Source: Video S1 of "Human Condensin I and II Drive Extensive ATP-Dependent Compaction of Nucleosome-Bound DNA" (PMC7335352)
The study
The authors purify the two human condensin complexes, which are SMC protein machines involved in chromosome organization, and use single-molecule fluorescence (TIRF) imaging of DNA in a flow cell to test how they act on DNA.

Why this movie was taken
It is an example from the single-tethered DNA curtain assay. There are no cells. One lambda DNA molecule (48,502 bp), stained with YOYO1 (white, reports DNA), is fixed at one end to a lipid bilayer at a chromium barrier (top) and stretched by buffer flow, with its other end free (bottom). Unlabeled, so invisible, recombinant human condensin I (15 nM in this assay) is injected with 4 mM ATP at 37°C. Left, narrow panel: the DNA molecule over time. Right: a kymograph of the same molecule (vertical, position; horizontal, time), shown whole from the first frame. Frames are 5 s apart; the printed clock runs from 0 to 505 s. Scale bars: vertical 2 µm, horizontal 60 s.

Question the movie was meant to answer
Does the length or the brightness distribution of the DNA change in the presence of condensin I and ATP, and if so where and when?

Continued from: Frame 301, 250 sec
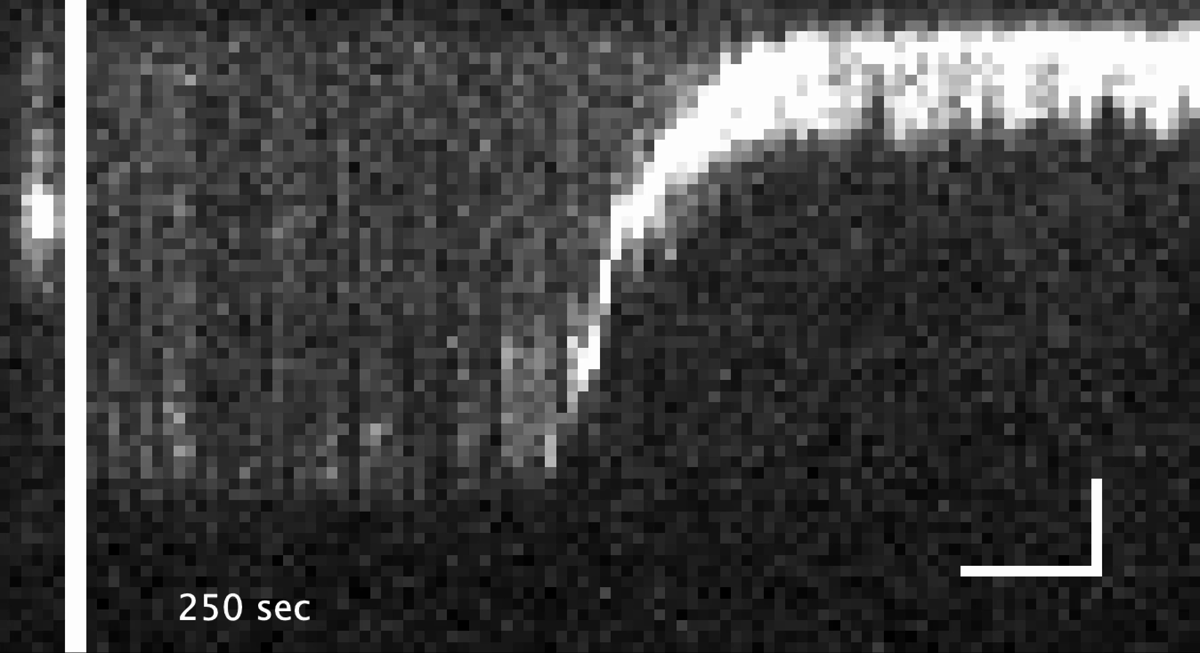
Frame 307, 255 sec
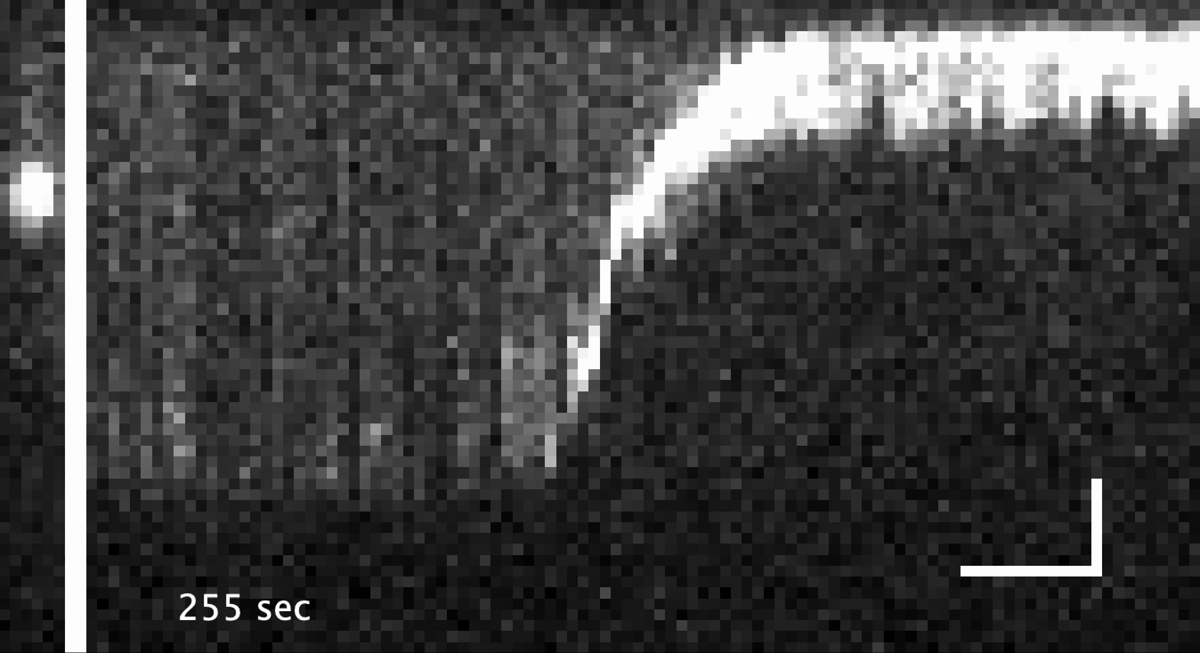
The loosened DNA draws back into one compact cluster as the core resumes its advance. The roughly 1 µm downstream tail has nearly gone, and the YOYO1-dense core has moved about 0.4 µm toward the tether, leaving the DNA's visible outer end about 4 µm from it, under half the starting extension. The tail may have been a loop or free end reeled back in by condensin. It could equally have folded back onto the cluster or drifted away from the surface, so its loss from view does not show that it is stably held.

The core is wider but hardly longer, as added DNA would make it, though sideways motion and saturation could contribute. Its advance corresponds to about 2 kb at the average extension, or 0.4 kb/s, within reach of a single condensin but also compatible with several complexes or bridging. Part of the brighter tether-side segment may have been absorbed, but the remainder has dimmed, so its brightening at 250 s was weak evidence of gathering there.

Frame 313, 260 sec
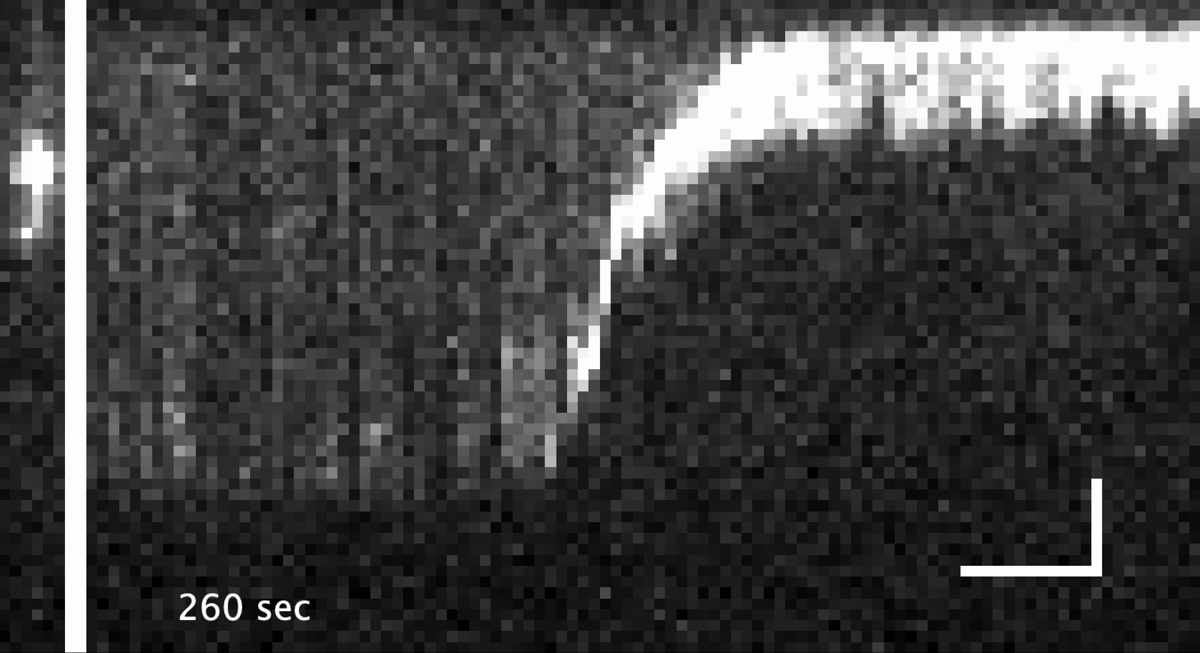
Condensed DNA is still being drawn toward the tether, but part of it has opened out again behind the advancing cluster. The YOYO1-dense core moves about 0.45 µm toward the tether, close to the pace of the previous step. Meanwhile a bright tail roughly 1 µm long now trails downstream of it, ending in a small dense spot. The DNA's outer end is therefore no nearer the tether than at 255 s, and the core is slightly smaller.

Condensin at the core is probably still reeling in tether-side DNA, about 2 kb at the average extension, while flow stretches out a loop or the free end. The dense spot could be a coil or fold in that tail, or DNA held by a separate complex. Slippage of DNA through the core could also move it tetherward without net gathering. The tail's reappearance within 5 s favours DNA that had merely folded back over DNA firmly taken in.

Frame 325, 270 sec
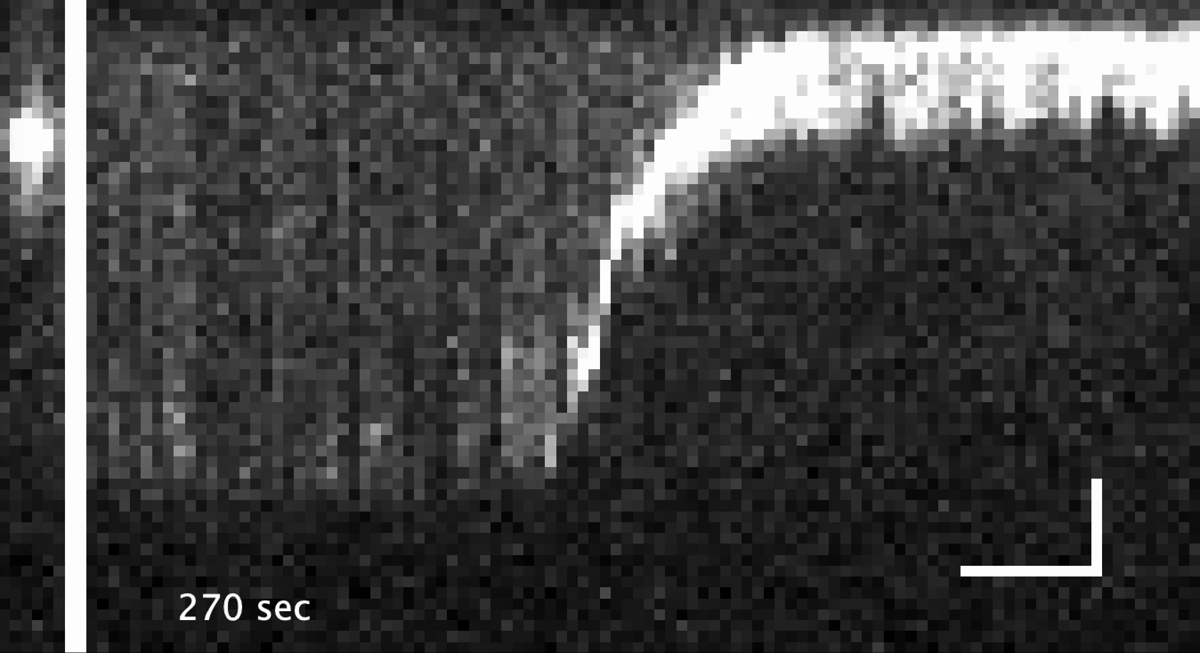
Condensin probably continues to gather the tether-side DNA, while the trailing DNA is partly drawn up behind the cluster. The dense YOYO1 core advances about 0.3 µm in each 5 s step, to roughly 2.4 µm from the tether, and becomes broader. At the average extension this is about 3 kb in 10 s, or 0.3 kb/s, slower than before 260 s. Rising tension toward the anchor, or complexes stalling, could explain the slowdown.

The downstream tail first dims and reaches slightly farther by 265 s, then shortens, so by 270 s the outer end has retreated about 0.5 µm overall. Its dense end spot also weakens and disappears, which favours a temporary coil or fold over DNA stably held by a separate complex. The net retreat of core and outer end together makes slippage through the core a less complete explanation. Faint stain beside the core's tether side may be DNA entering it, but slackening or bridging could contribute.

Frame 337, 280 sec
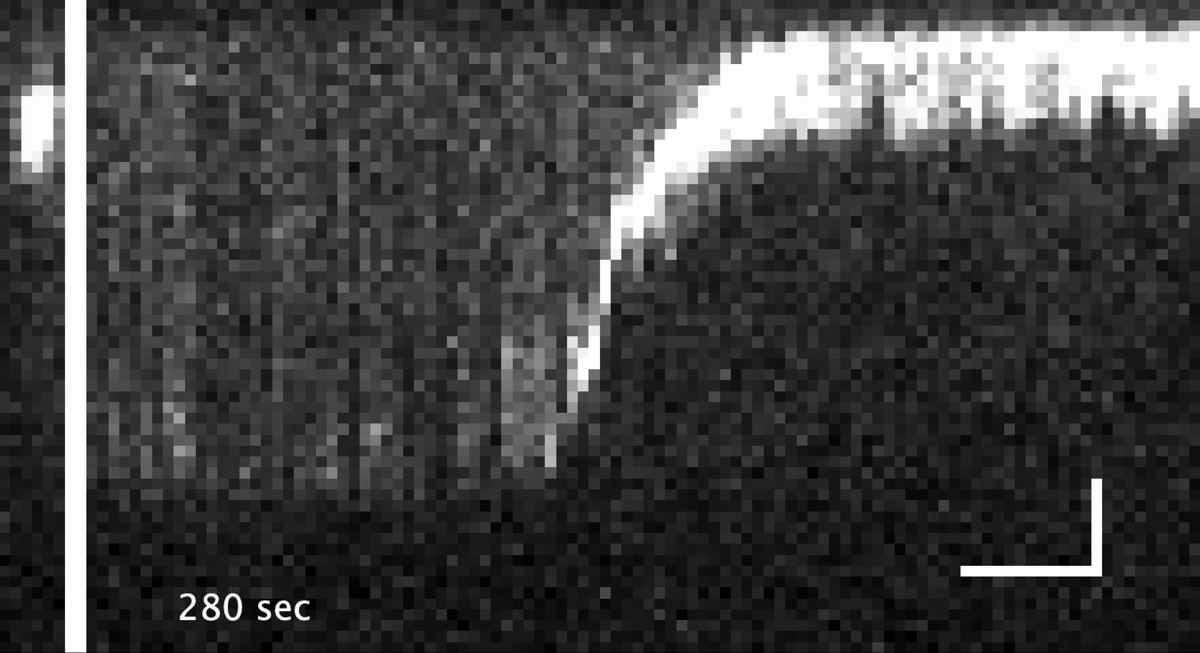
The condensed DNA changes from a round cluster with a trailing tail into one longer body reaching toward the tether. By 275 s the core has barely moved, but YOYO1 stain thickens just downstream of it while the outer tail fades, so trailing DNA is probably being gathered in or folding back. By 280 s the dense body's inner edge has advanced about 0.5 µm, its outer edge has stayed put, and little tail remains. The DNA's outer end now lies about 3.2 µm from the tether, roughly a third of its starting reach.

Condensin may be reeling DNA in from the tether side while loops accumulate along the body rather than at one point. The body has narrowed as it lengthened, however, so flow may simply have stretched the existing cluster; with saturated stain, uptake cannot be separated from this reshaping. Slackening of the tether-side DNA or bridging could also extend the dense region. The tail has disappeared before and returned, so its loss may again be temporary.

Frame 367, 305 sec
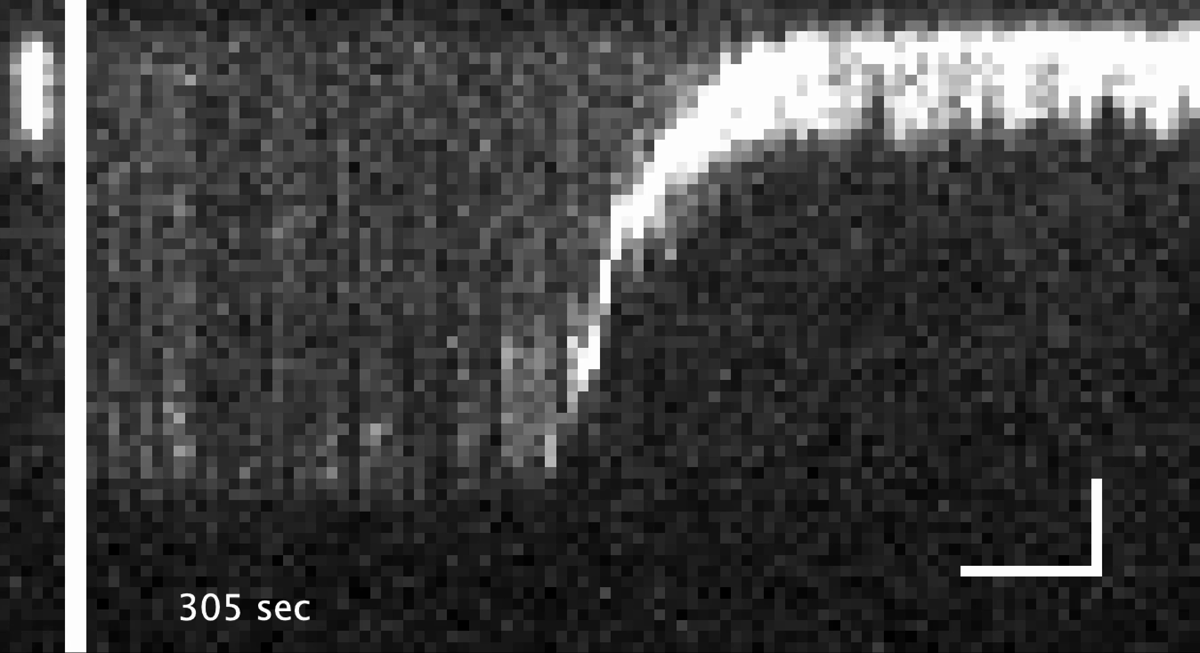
Condensation has now spread almost the whole way to the anchor, leaving little resolvable extended DNA. The dense YOYO1 body's inner edge, still unmoved at 285 s, advances about 0.5 µm by 290 s and a similar distance more by 305 s, to within a few tenths of a micrometre of the tether. The DNA's outer end retreats about 0.7 µm overall, to roughly 2.5 µm from the tether. The faint tail briefly returned at 285 s and was gone by 290 s, so its earlier loss was indeed temporary.

The full 48.5 kb now spans just over a quarter of its starting reach, an average packing nearly four-fold denser. Condensin has probably gathered the last tether-side DNA, although bridging remains possible. The outer end's slower retreat, about 0.15 kb/s at the original extension, fits the shrinking supply of free DNA as well as stalling complexes. The body stays a narrow thread about 2 µm long, so flow probably still stretches the compacted DNA against the anchor.

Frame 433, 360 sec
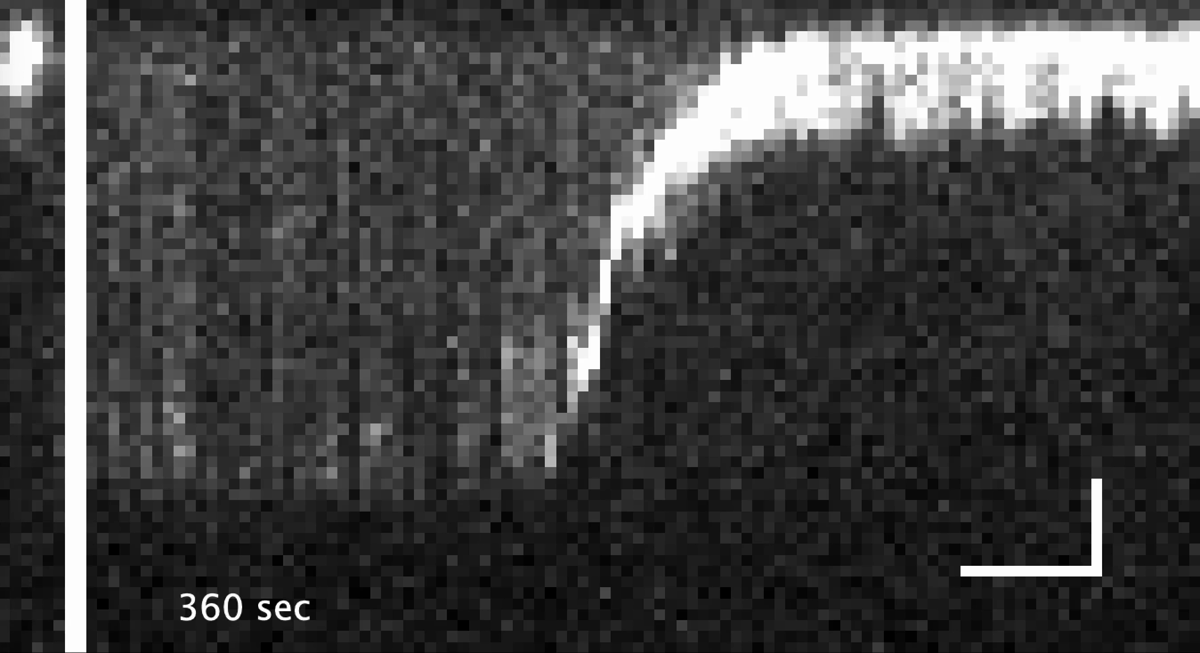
Compaction has essentially reached the anchor, and the DNA shifts from steady gathering to fluctuating around a short, dense state. The body's inner edge closes the last few tenths of a micrometre to the barrier by about 330 s, while its outer end draws in only a few tenths of a micrometre by 350 s, with partial re-extensions near 325 and 340 s. With little unfolded DNA left, condensin probably has almost no substrate to reel in, though stalled complexes would look similar.

From about 315 s the YOYO1 signal also becomes uneven within the body: it dims at 315–320 s, recovers by 330 s, and dims again at 340–345 s before a partial recovery at 350 s. The recoveries argue against simple dye loss and favour movement out of the TIRF field or local loosening.

By 360 s the bright body has shrunk to about 1.6 µm, grown rounder and swung sideways, while faint stain still trails downstream about as far as before. Not all the DNA has therefore been drawn in, so recoil or folding of part of it, or its movement away from the surface, explains this better than new compaction. The compacted DNA remains flexible under flow, while the unlabelled condensin's activity stays unknown.

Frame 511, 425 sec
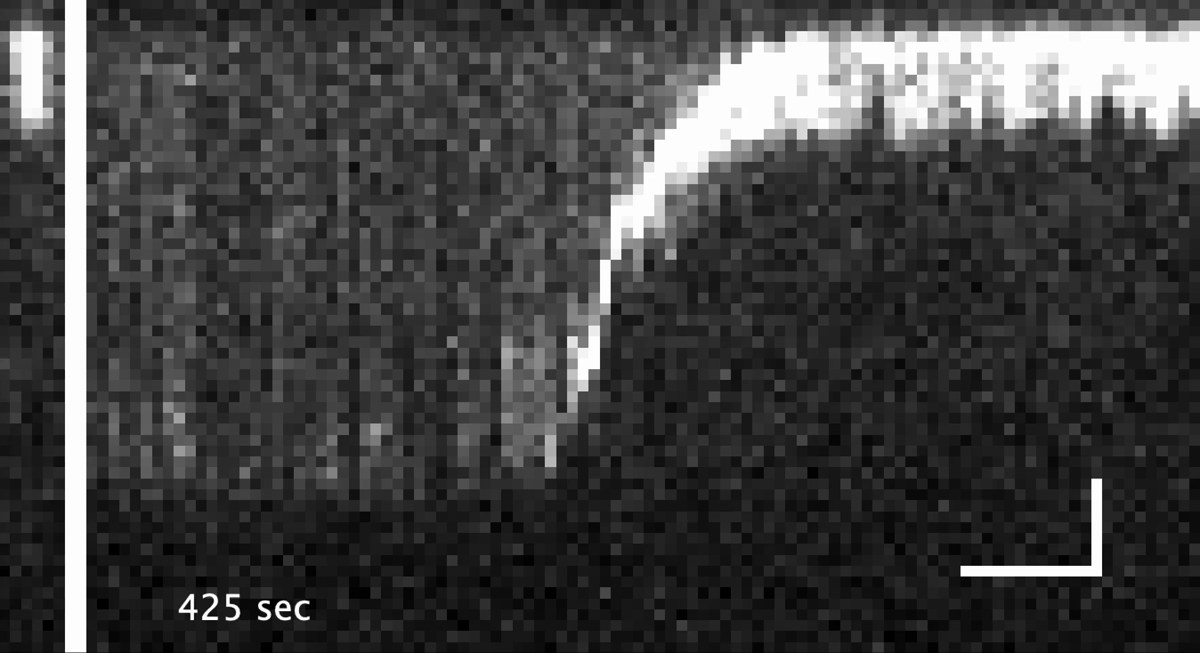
The DNA has settled into a short, dense state that neither compacts further nor reopens. The contraction at 360 s has reversed by 365–370 s, when the YOYO1-stained body is again a narrow thread of about 2.2 µm. It is still close to 2 µm long at 425 s, so the 360 s shape was temporary.

All 48.5 kb now spans a bit less than a quarter of its original reach, and flow has not pulled it out again for over a minute. Some linkages therefore persist or are continually replaced, probably condensin-held loops, bridges or both. The plateau could mean that gathering balances slippage, or that complexes have stalled. It need not be one uniform fibre: in another movie from this study, labelled condensin near the anchor sits at the tether-side edge of the DNA while the rest trails downstream in flow, and such trailing loops could make up much of the thread seen here.

The thread keeps a steady length through 405 s. At 410 s its outer part dims, leaving a bright body of about 1.4 µm, while faint stain still reaches the former end; it recovers by 415–420 s. That recovery argues against dye loss and favours movement relative to the TIRF field or brief local loosening.

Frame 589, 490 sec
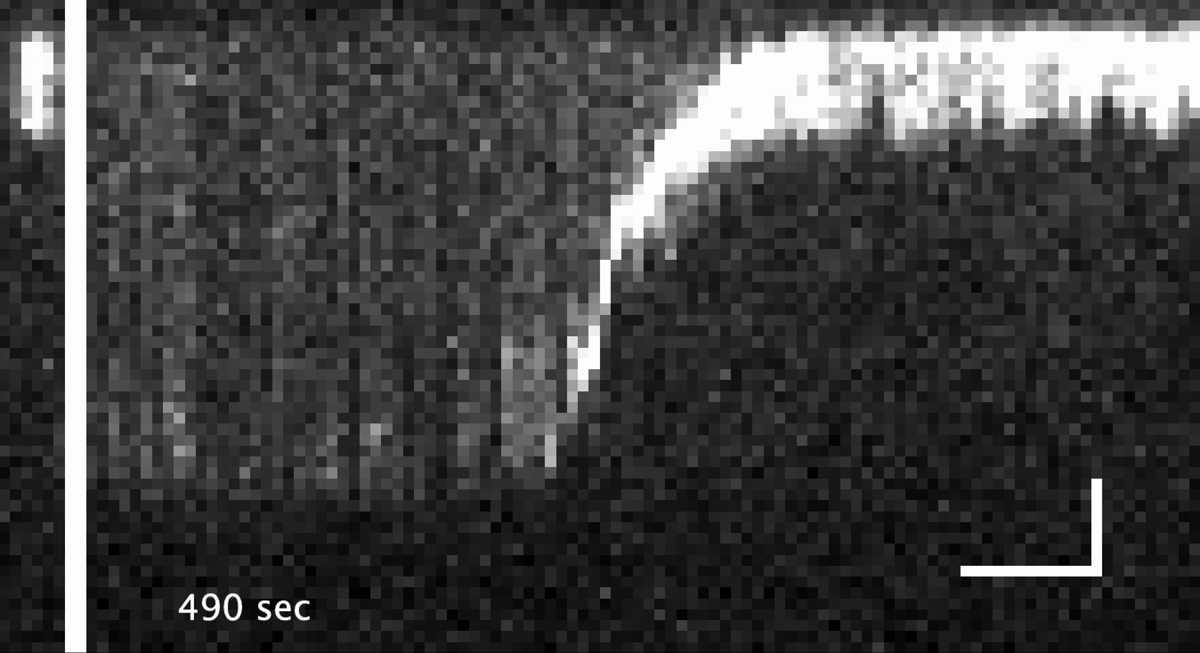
The DNA stays in its compacted plateau, but its outer part recoils and is stretched out again, twice in half a minute. The YOYO1-stained body holds at about 2 µm through 455 s, then by 465 s draws up toward the anchor into a rounder body of about 1.3 µm. This contraction is deeper than at 360 s, because the faint outer stain draws in as well. Flow has stretched the body back to about 2.1 µm by 475 s. It shortens again to about 1.7 µm at 480 s and is a narrow thread of about 2.1 µm once more at 485–490 s.

These rapid reversals argue against a stable new round of gathering. The compacted DNA probably behaves like a soft spring: drag on such a short body is weak, so thermal motion or a dip in flow could let it coil or fold until flow extends it. Condensin gathering some DNA that later slips is also possible, and the unlabelled protein leaves this open.

Re-extension stops each time at the plateau length, far short of the original 9 µm, so the linkages holding most of the compaction survive. Whether ATP-driven cycling or static bridging maintains them cannot be told here.

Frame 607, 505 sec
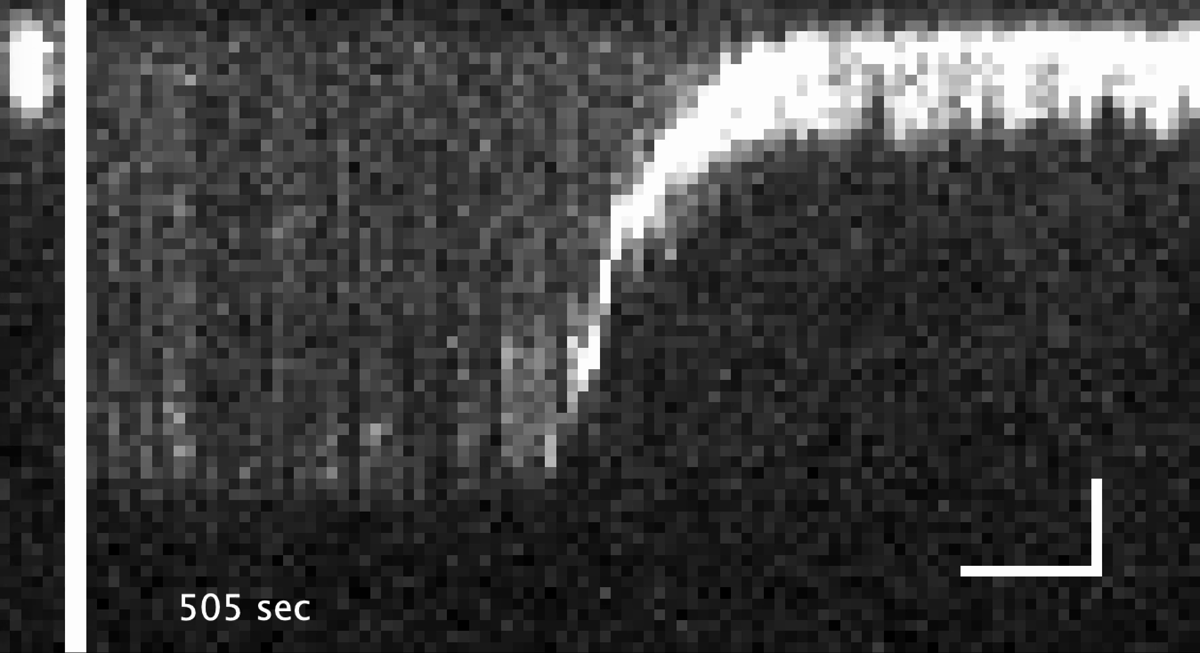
The compacted DNA recoils once more and largely re-extends, ending the movie still within its short, dense plateau. The thread of about 2.1 µm shortens slightly by 495 s. By 500 s its bright core has rounded up to about 1.2 µm near the anchor, with fainter YOYO1 stain trailing downstream almost to the former end, and by 505 s the body is again nearly 2 µm long, though broader than at 490 s. Yet another contraction that starts to reverse within seconds fits soft, condensed DNA fluctuating under weak drag better than new lasting gathering; the faint trailing stain suggests that only part of the DNA drew up or left the brightest TIRF field.

Overall, DNA with condensin I and ATP shortened from about 9 µm to roughly 2 µm. Compaction began at the low-tension free end near 210 s, reached the anchor over the next two minutes or so, and was not undone by flow. The moving dense cluster fits loop extrusion, but no loop was resolved, bridging remains possible, and ATP dependence needs a control.

